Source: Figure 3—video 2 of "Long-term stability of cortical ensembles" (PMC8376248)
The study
The authors use two-photon calcium imaging in awake, head-fixed mice, free to run on a wheel, to record the same layer 2/3 pyramidal neurons of visual cortex over weeks. They group neurons that fire together into ensembles, with and without visual stimulation.

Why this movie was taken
It shows raw visually evoked activity in one field on day 1 (left) and day 46 (right). Pyramidal neurons express GCaMP6s or GCaMP6f (which one here is not stated), brighter when calcium rises. In the evoked protocol, drifting gratings of one orientation appear for 2 s, separated by 1–5 s of static screen; no stimulus marks are visible in the frames shown. Images are maximum projections of three planes 5 µm apart, about 140 µm deep, one set every 81 ms. Circles mark neurons assigned to ensembles, one colour per ensemble (blue, green, red). Traces below are the summed calcium signal of each ensemble, in arbitrary units; the black vertical line marks current time. Each side covers 2 min, played 5x faster. Scale bar 50 µm.

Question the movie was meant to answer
How does the activity of the circled groups compare between the two days?

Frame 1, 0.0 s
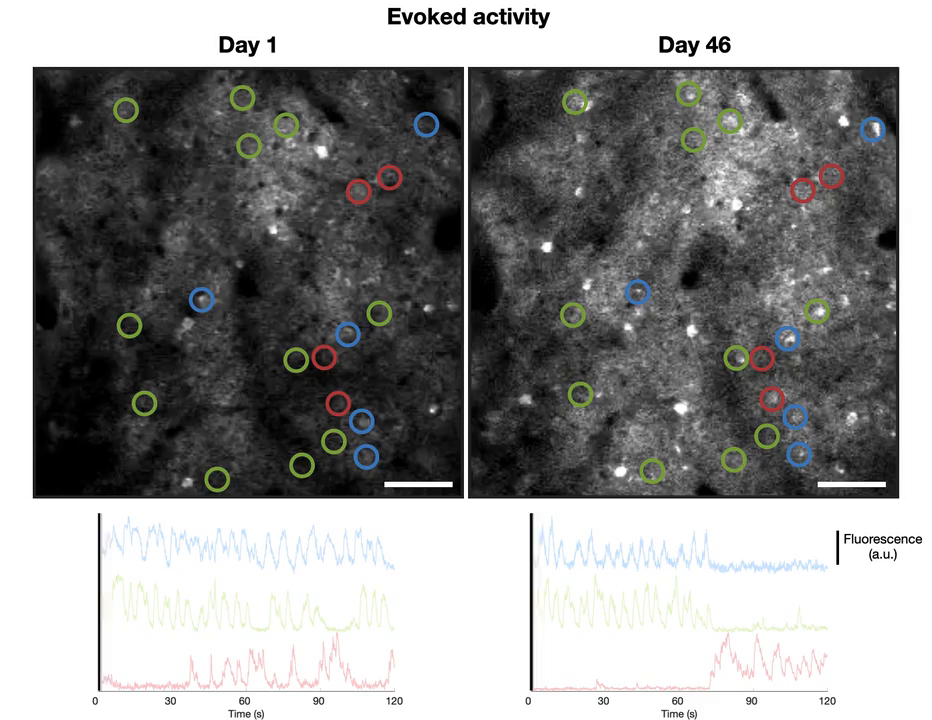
Layer 2/3 pyramidal neurons of mouse visual cortex receive visual input largely through layer 4 and excite one another through recurrent synapses. Their spikes open voltage-gated calcium channels, and GCaMP reports the calcium rise, which outlasts the spikes by hundreds of milliseconds or more, so it blurs spike timing. In mouse cortex, neurons with different orientation preferences are intermingled with only weak clustering [PMC4974656], which fits the scattered members of these three ensembles: five cells (top trace), eleven (middle) and four (bottom). Neighbouring cells can belong to different groups. The experiment asks whether the same cells still fire together 45 days later when gratings drive them.

The field is recognisably the same on both days, since dark gaps, probably blood vessels, keep their positions relative to the circled somata. At time zero, most circled cells on day 1 barely exceed the surrounding neuropil, so little calcium is elevated. On day 46, several members of the top and middle groups are brighter, although the neuropil is brighter too, so expression or imaging settings may contribute. Bright uncircled somata may be active or simply rich in indicator.

The faint, full-length traces already show repeated transients on both days. On day 46, the top and middle groups quieten near 72 s, just as the bottom group becomes active. The drawn sums run about 2 s ahead of the images, so the timing of cellular events is best taken from the somata themselves.

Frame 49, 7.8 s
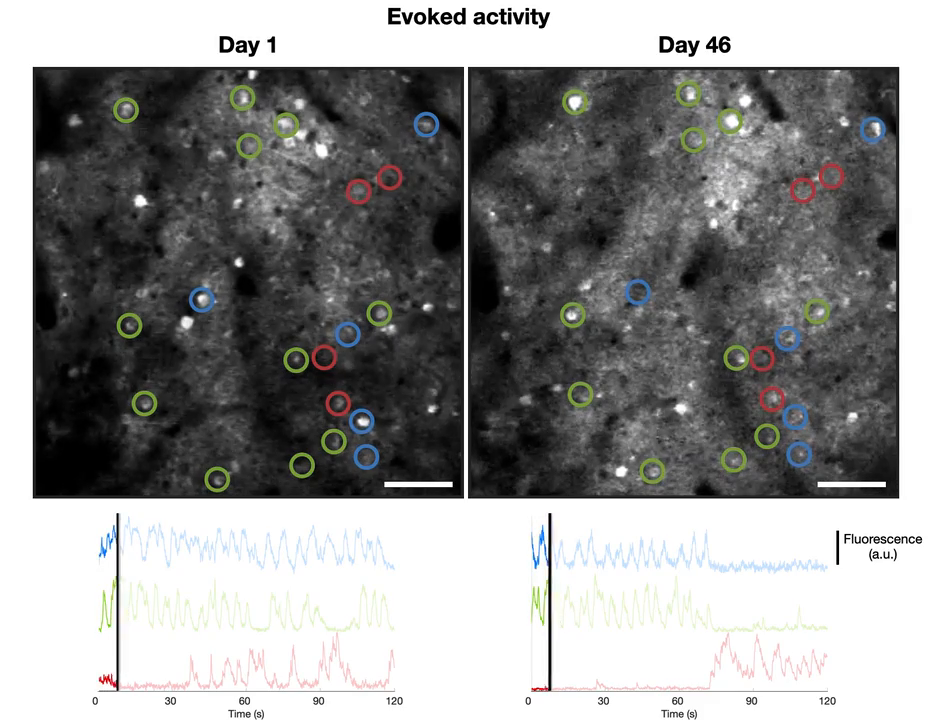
The middle group fires in repeated bouts on both days while the bottom group stays mostly near baseline, so grating drive is probably reaching some ensembles and not others. On day 1, its members brighten at about 4–5 s and dim by 6.5 s; a stronger bout begins at 7.8 s, when the upper members and several distant ones brighten together. A spacing of roughly 4 s fits the 3–7 s grating cycle, but without stimulus marks this link is a guess. The nearer of the bottom group's upper-right pair glows weakly on day 1 from about 3 s and fades by 7–8 s, without its partners.

Membership in a bout is partial. On day 46, members in the lower right brighten most at 3.9–5.2 s, whereas the upper-left cell and one at the left are brighter at 7.8 s. The top group on day 1 climbs mainly through two of its five cells, and on day 46 it dims by 3.9 s and recovers by 6.5 s, out of step with the middle group. That offset suggests different inputs or response timing. On day 1, an uncircled soma at the left brightens and dims with the middle group, so coactivity in one bout does not define membership.

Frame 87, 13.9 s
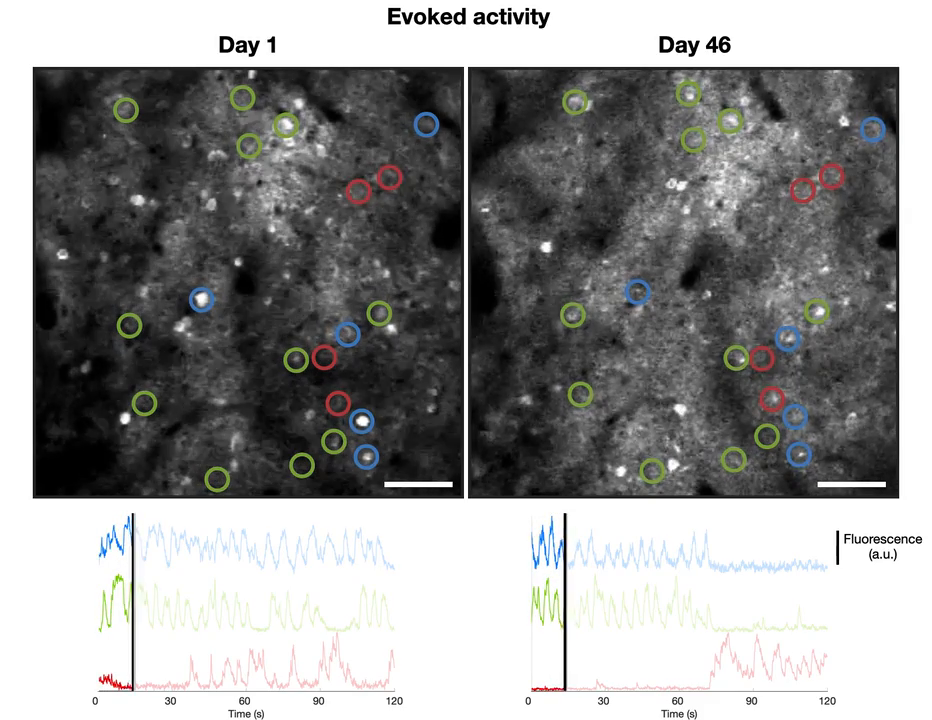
The top and middle ensembles now alternate more clearly on both days, so the two groups probably receive different drive, or respond at different times in the grating cycle. On day 1, the middle group holds a high calcium plateau of roughly 4 s, longer than one 2 s grating, perhaps because slow GCaMP decay joins successive responses. Its members are staggered: the upper-left and right-hand cells are bright until about 11 s and dim by 13.9 s, while one upper cell brightens at 10.9 s and stays lit. The central top-group neuron does the reverse, dimming during the plateau and brightening at 13 s. On day 46, the top group's upper-right cell peaks at 10.9 s, when the middle group's upper-left cell is dim. Inhibitory competition could contribute, but is not tested here.

The top group's strongest contributors differ: its central and lower-right cells dominate on day 1 but stay faint on day 46. The bottom group remains quiet on both days.

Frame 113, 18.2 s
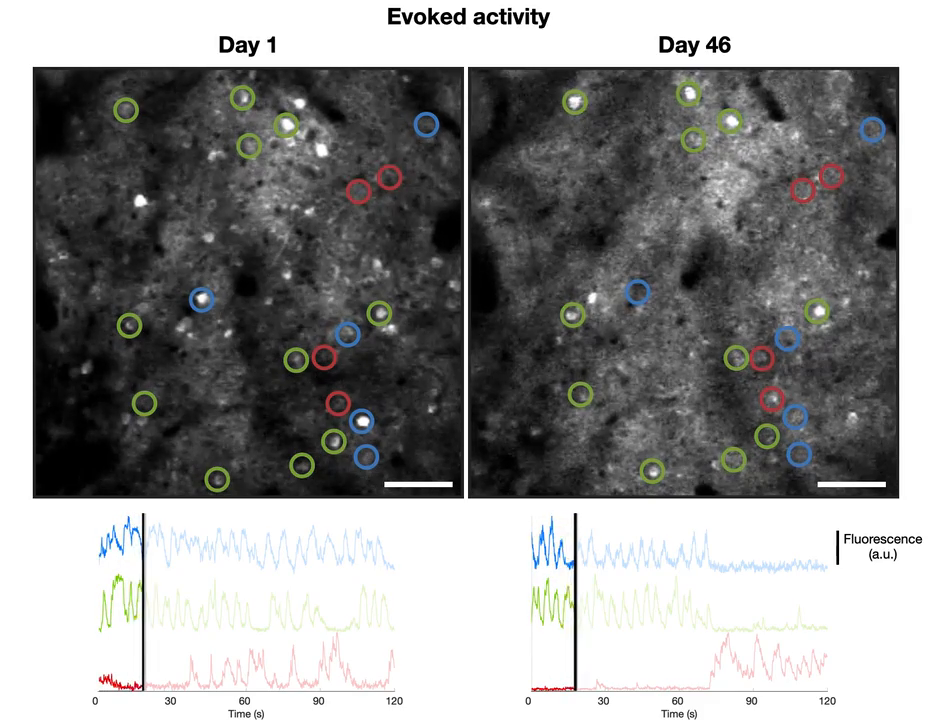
The middle ensemble is recruited again on both days, and nearly all its members take part, while on day 46 the top group falls toward baseline as the middle group rises. There, the middle group's upper-left, upper and right-hand members brighten from about 15.4 s. Its left-hand cell peaks around 16.1–17.5 s, then dims as the lowest member brightens at 18.2 s. This stagger probably reflects different inputs or response phases within one shared bout, with GCaMP decay blurring the order.

Several uncircled neurons bright at 13.9–14.6 s fade by 16.1 s as the middle group climbs, so active populations change across the field, consistent with a new stimulus phase. An uncircled soma beside the left-hand member joins this bout.

On day 1 the handover is incomplete: two top-group neurons stay bright while middle members flare near 15.4 s, dip and rise again by 18.2 s. The upper-left member, strong on day 46, reaches only about half its range in the first flare and barely joins the second. The bottom group stays quiet on both days.

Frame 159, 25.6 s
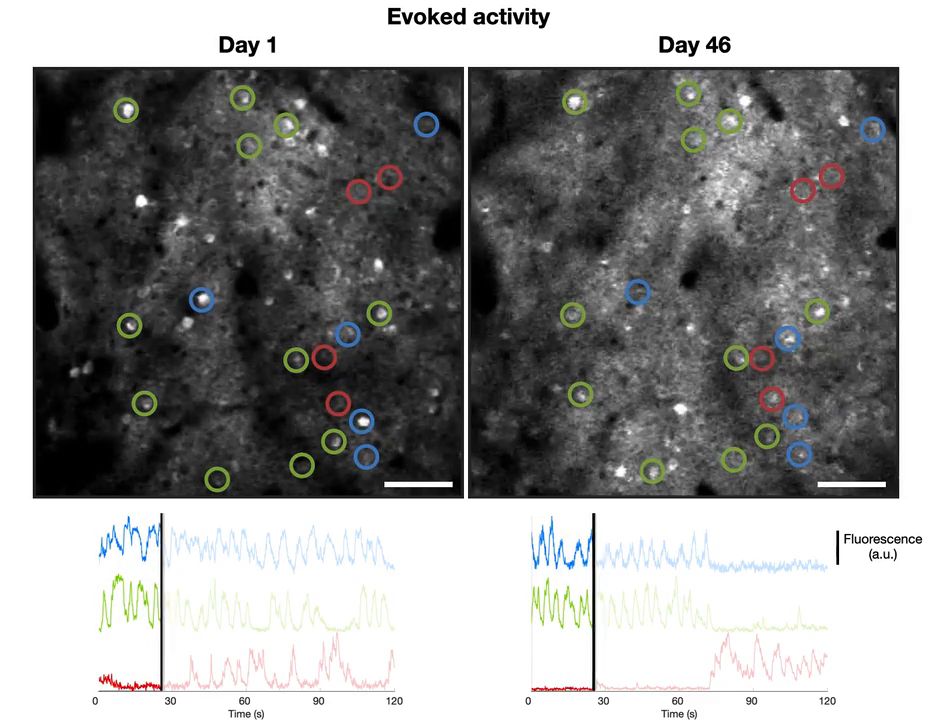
Both active ensembles complete another cycle, but different members carry successive bouts, so each summed trace hides turnover among its cells. On day 1, the top group's two strong neurons dim together by 20.6 s and recover in sequence, the lower-right cell by 21.9 s and the central one by 23.2 s. They probably share some drive but differ in response timing. Two uncircled neurons beside the central cell flare with it and fade by 25.6 s.

In day 1's middle group, the right-hand cell stays bright until 21.9 s, whereas the upper-left cell, weak in the last bout, flares at 25.6 s. The uncircled soma below that cell, which followed this group earlier, returns alongside it.

On day 46, the top group's upper-right cell brightens around 20.6–21.9 s, but the upper of its right-side members leads at 25.6 s. Two uncircled neurons near the bottom flare at 21.9 and 25.6 s, a spacing compatible with repeated gratings. The bottom group remains quiet.

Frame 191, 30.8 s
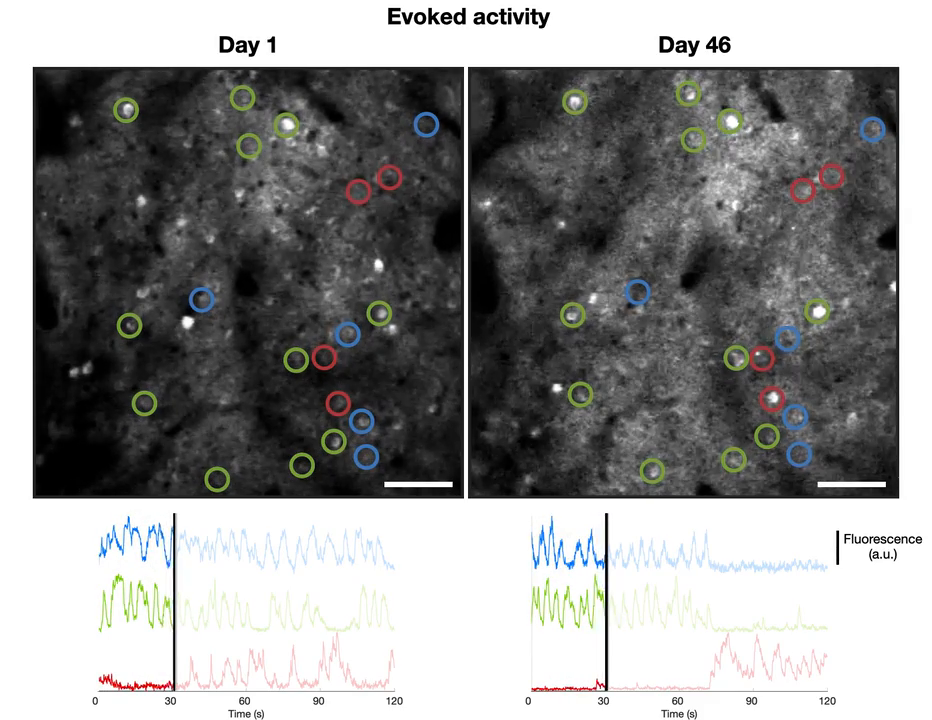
The day 46 field hands activity from the top ensemble to the middle one, probably as a new response phase begins. The top group's upper right-side member is bright until 26.4 s and its upper-right cell until 27.4 s. Both then dim as the middle group's upper, right-hand and left-hand members brighten together by 28.2 s. This is one of its broadest bouts so far.

The bottom ensemble also breaks its silence on day 46, but through a single cell: one lower member flares at 29.0 s and is still bright at 30.8 s, while the other somata stay dim and the summed trace barely lifts. One neuron can evidently be driven without recruiting its ensemble.

On day 1, the top group's two strong cells stay bright until 28.2 s, then decline. An uncircled neighbour of the central cell brightens at 28.2 s and outlasts it, so their earlier joint flare was not tight coupling. The middle group's upper-left cell returns at 29.0 s, and an upper member follows at 30.8 s.

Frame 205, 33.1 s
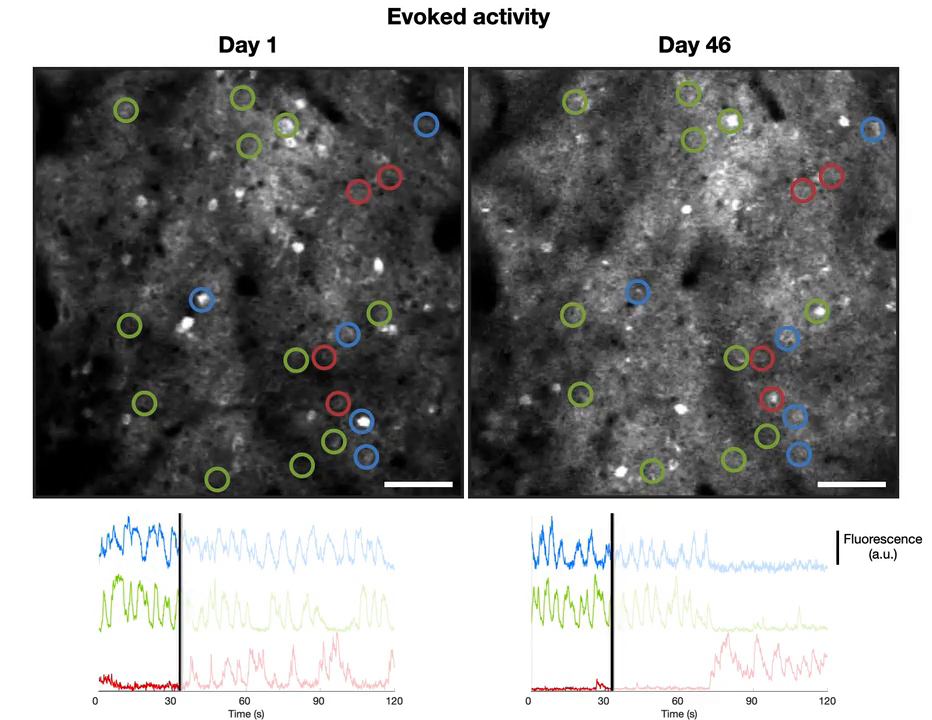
On day 1, the field switches from the middle ensemble to the top one, probably at a new stimulus phase. The top group's central and lower-right cells are dim at 31.1 s, light up together by 31.6 s and stay bright to 33.1 s. This onset is tighter than their staggered recovery near 22 s, so their relative timing varies between bouts. The middle group's upper-left and upper members fade over a similar period, though slow GCaMP decay means their firing may have stopped earlier. Several uncircled neurons join by 32.3 s, so the switch extends beyond the circled cells.

On day 46, the middle bout ends unevenly: the upper-left and left-hand members dim first, while one upper cell and the right-hand cell remain visible. Uncircled neurons near the bottom flare from about 31.6 s, as does one beside the top group's upper-right cell. The top group itself responds only weakly, through small rises shared by several members rather than one leader. The bottom group's lone active member is fading without recruiting the others.

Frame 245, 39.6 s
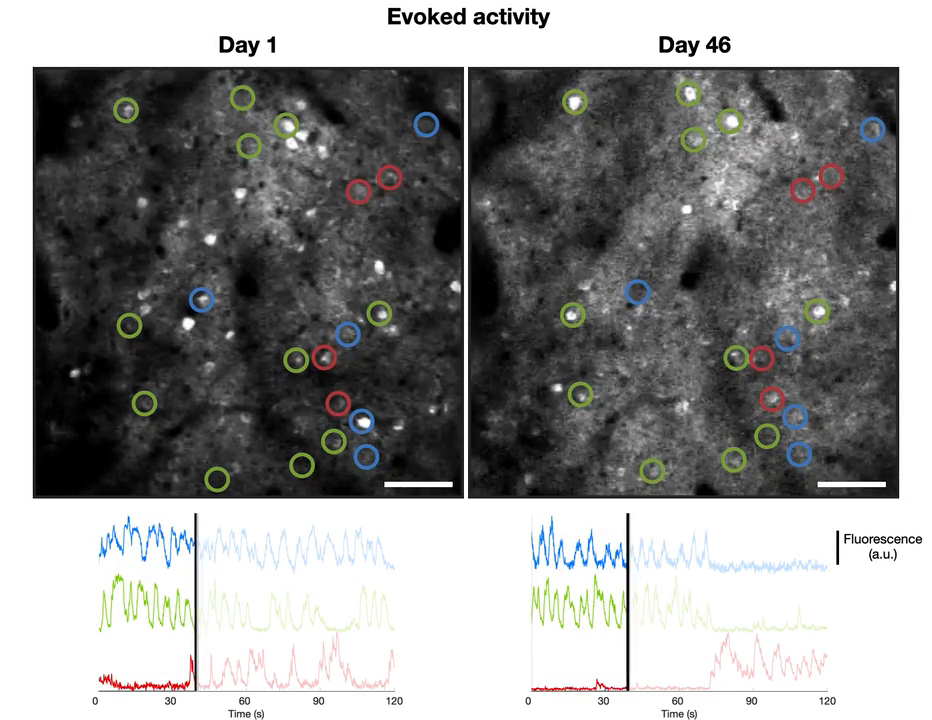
The bottom ensemble makes its first large response on day 1. The upper cell of its lower pair, next to a middle-group member, lights up near 39.6 s, and the farther cell of the upper-right pair is just starting to brighten; the nearer one rises only slightly. Some input now drives these cells, though the sum may rest on few of them. On day 46 their trace stays flat, so the dim glow of one lower member is probably resting indicator rather than firing.

Day 46's middle ensemble fires two broad bouts, at 34.2–35.2 s and again at 39.6 s. Both recruit the upper-left, upper, left-hand and right-hand members, so reactivation is more consistent than the earlier turnover suggested. Between them, the uncircled bottom neurons return at 37.5–38.4 s, about 5 s after their last flare, which fits a repeating grating cycle.

On day 1, middle-group bouts are patchier: the right-hand cell joins at 34.2 s and from 37.5 s, the upper-left mainly at 37.5–38.4 s. The top group's lower-right cell stays bright while the central one fades.

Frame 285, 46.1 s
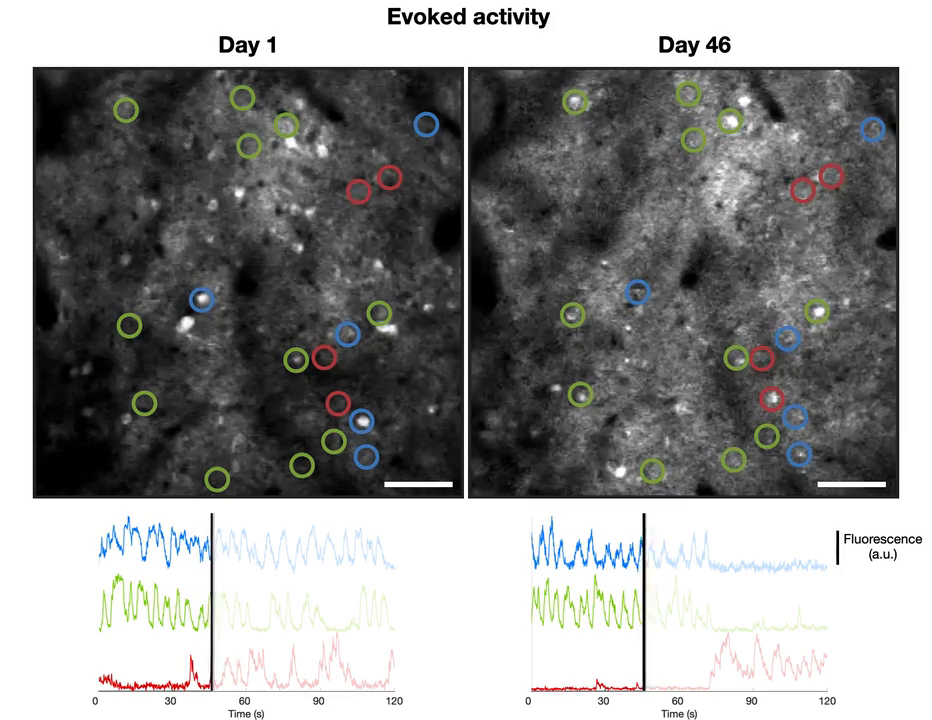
On day 1, activity alternates cleanly between the top and middle ensembles, which suggests successive response phases drive partly separate populations. The top group's central and lower-right cells are bright at 41.7–42.8 s. Both weaken by 43.9 s as the middle group's right-hand and upper-left members brighten, then recover by 46.1 s. The uncircled soma below the central cell now flares with it, and another lights beside the fading right-hand member. In the bottom ensemble, the farther of the upper-right pair brightens by 40.3 s alongside its lower partner, and both are back near baseline by about 43–44 s, so recruitment was brief.

On day 46, the middle group's upper member outlasts the others until 41.7 s. A new bout at 43.9–44.9 s then recruits the upper-left, left-hand and right-hand cells. Uncircled bottom neurons flare before and after it, at 42.8 and 46.1 s, again opposite in phase to this group. One lower bottom-group member brightens by 44.9 s with a tiny rise in the sum, so its glow is not purely resting indicator, but its partners stay near baseline.

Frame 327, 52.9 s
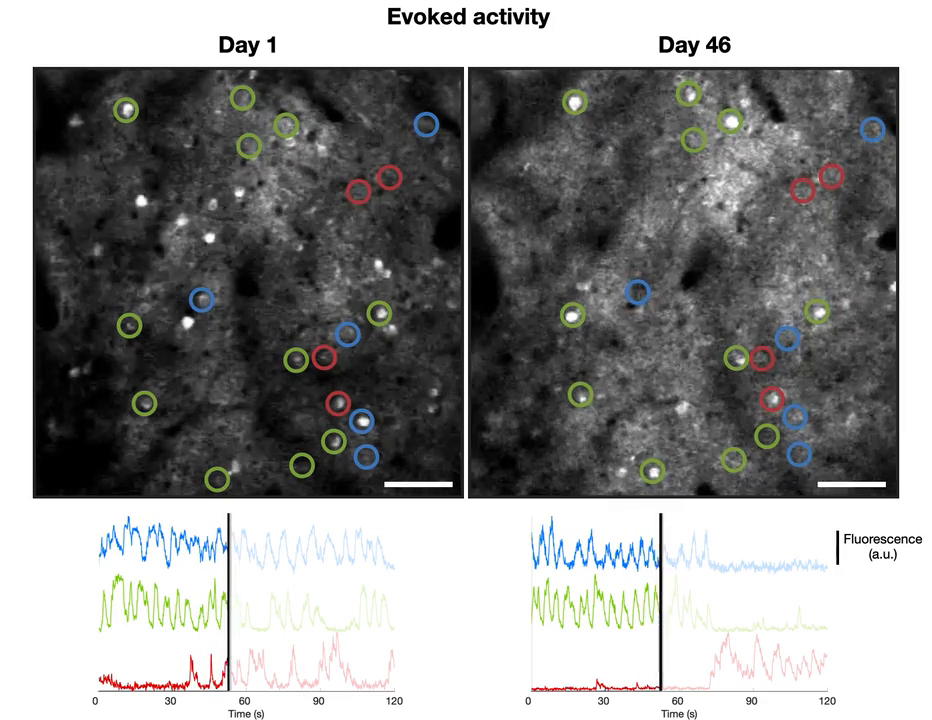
Both active ensembles repeat their cycle, and the bottom ensemble is recruited more often on day 1, so the drive reaching it has probably changed over this recording. Both cells of its lower pair flare together near 48 s and fade within about 2 s. From 52 s the lower of the two, above the top group's lower-right cell, brightens again while its neighbour and the upper-right pair stay faint, so recruitment still looks partial.

The top group's central cell fades after 46.1 s, flares at 50.6 s and fades again, about one 4–5 s cycle. Between flares, the middle group's upper members and right-hand cell brighten by 48.3–49.5 s; the upper-left and right-hand cells lead the next bout at 52.9 s. The top group's lower-right cell stays visible throughout, so only part of that group alternates with the middle one here.

On day 46, the middle group's upper-left, upper, left-hand and lowest members are bright together around 49.5 s and again at 52.9 s, the left-hand one staying lit in between, as an uncircled bottom neuron flares between bouts. The lower bottom-group member fades from its last flare and brightens modestly once more at 49.6 s, again without its partners, so single-cell activity recurs while the ensemble's sum stays almost flat.

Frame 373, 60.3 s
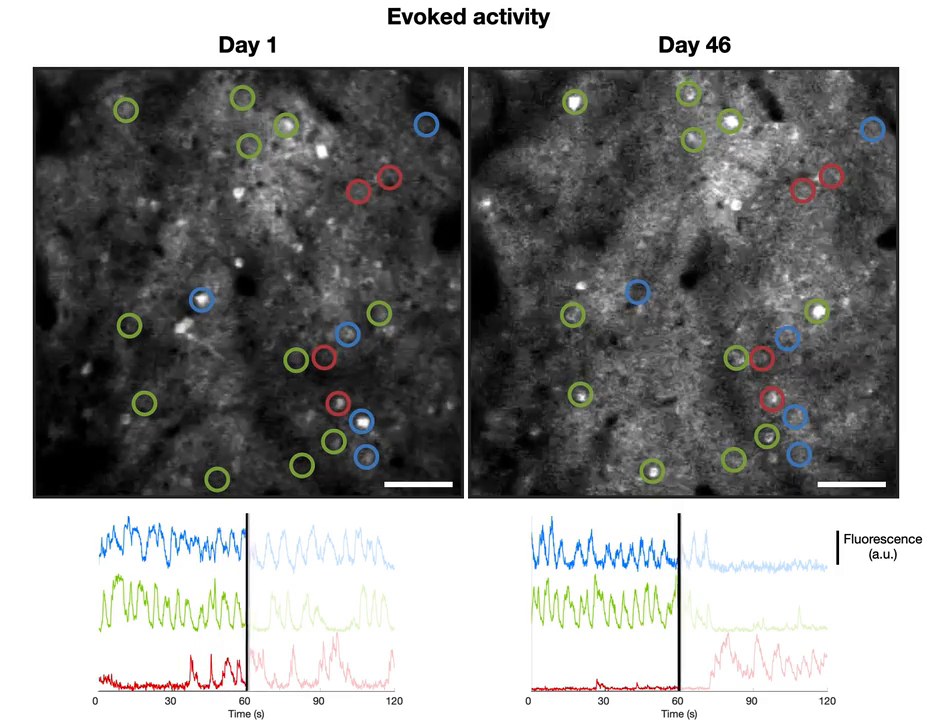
On day 1, the bottom ensemble now fires in the same repeating cycle as the others, so input has probably reached at least one of its cells on successive cycles. Its member above the top group's lower-right cell is bright at 54.2–55.3 s, dims by 56.6 s, and is bright again at 59.0 s. The upper-right pair stays faint, so the summed rises rest largely on this one neuron. The top group's central cell is in opposite phase, bright at 56.6 s and 60.3 s, while its lower-right cell stays lit throughout and blunts the alternation.

On day 46, the middle bout fades by 56.6 s as the uncircled bottom neurons and the top group's upper-right cell brighten. The middle group returns by 57.9 s and its summed calcium climbs higher at 60.3 s: the lowest member joins as the left-hand one dims. Staggered firing, with slow GCaMP decay, could sustain this bout. The bottom ensemble remains quiet there.

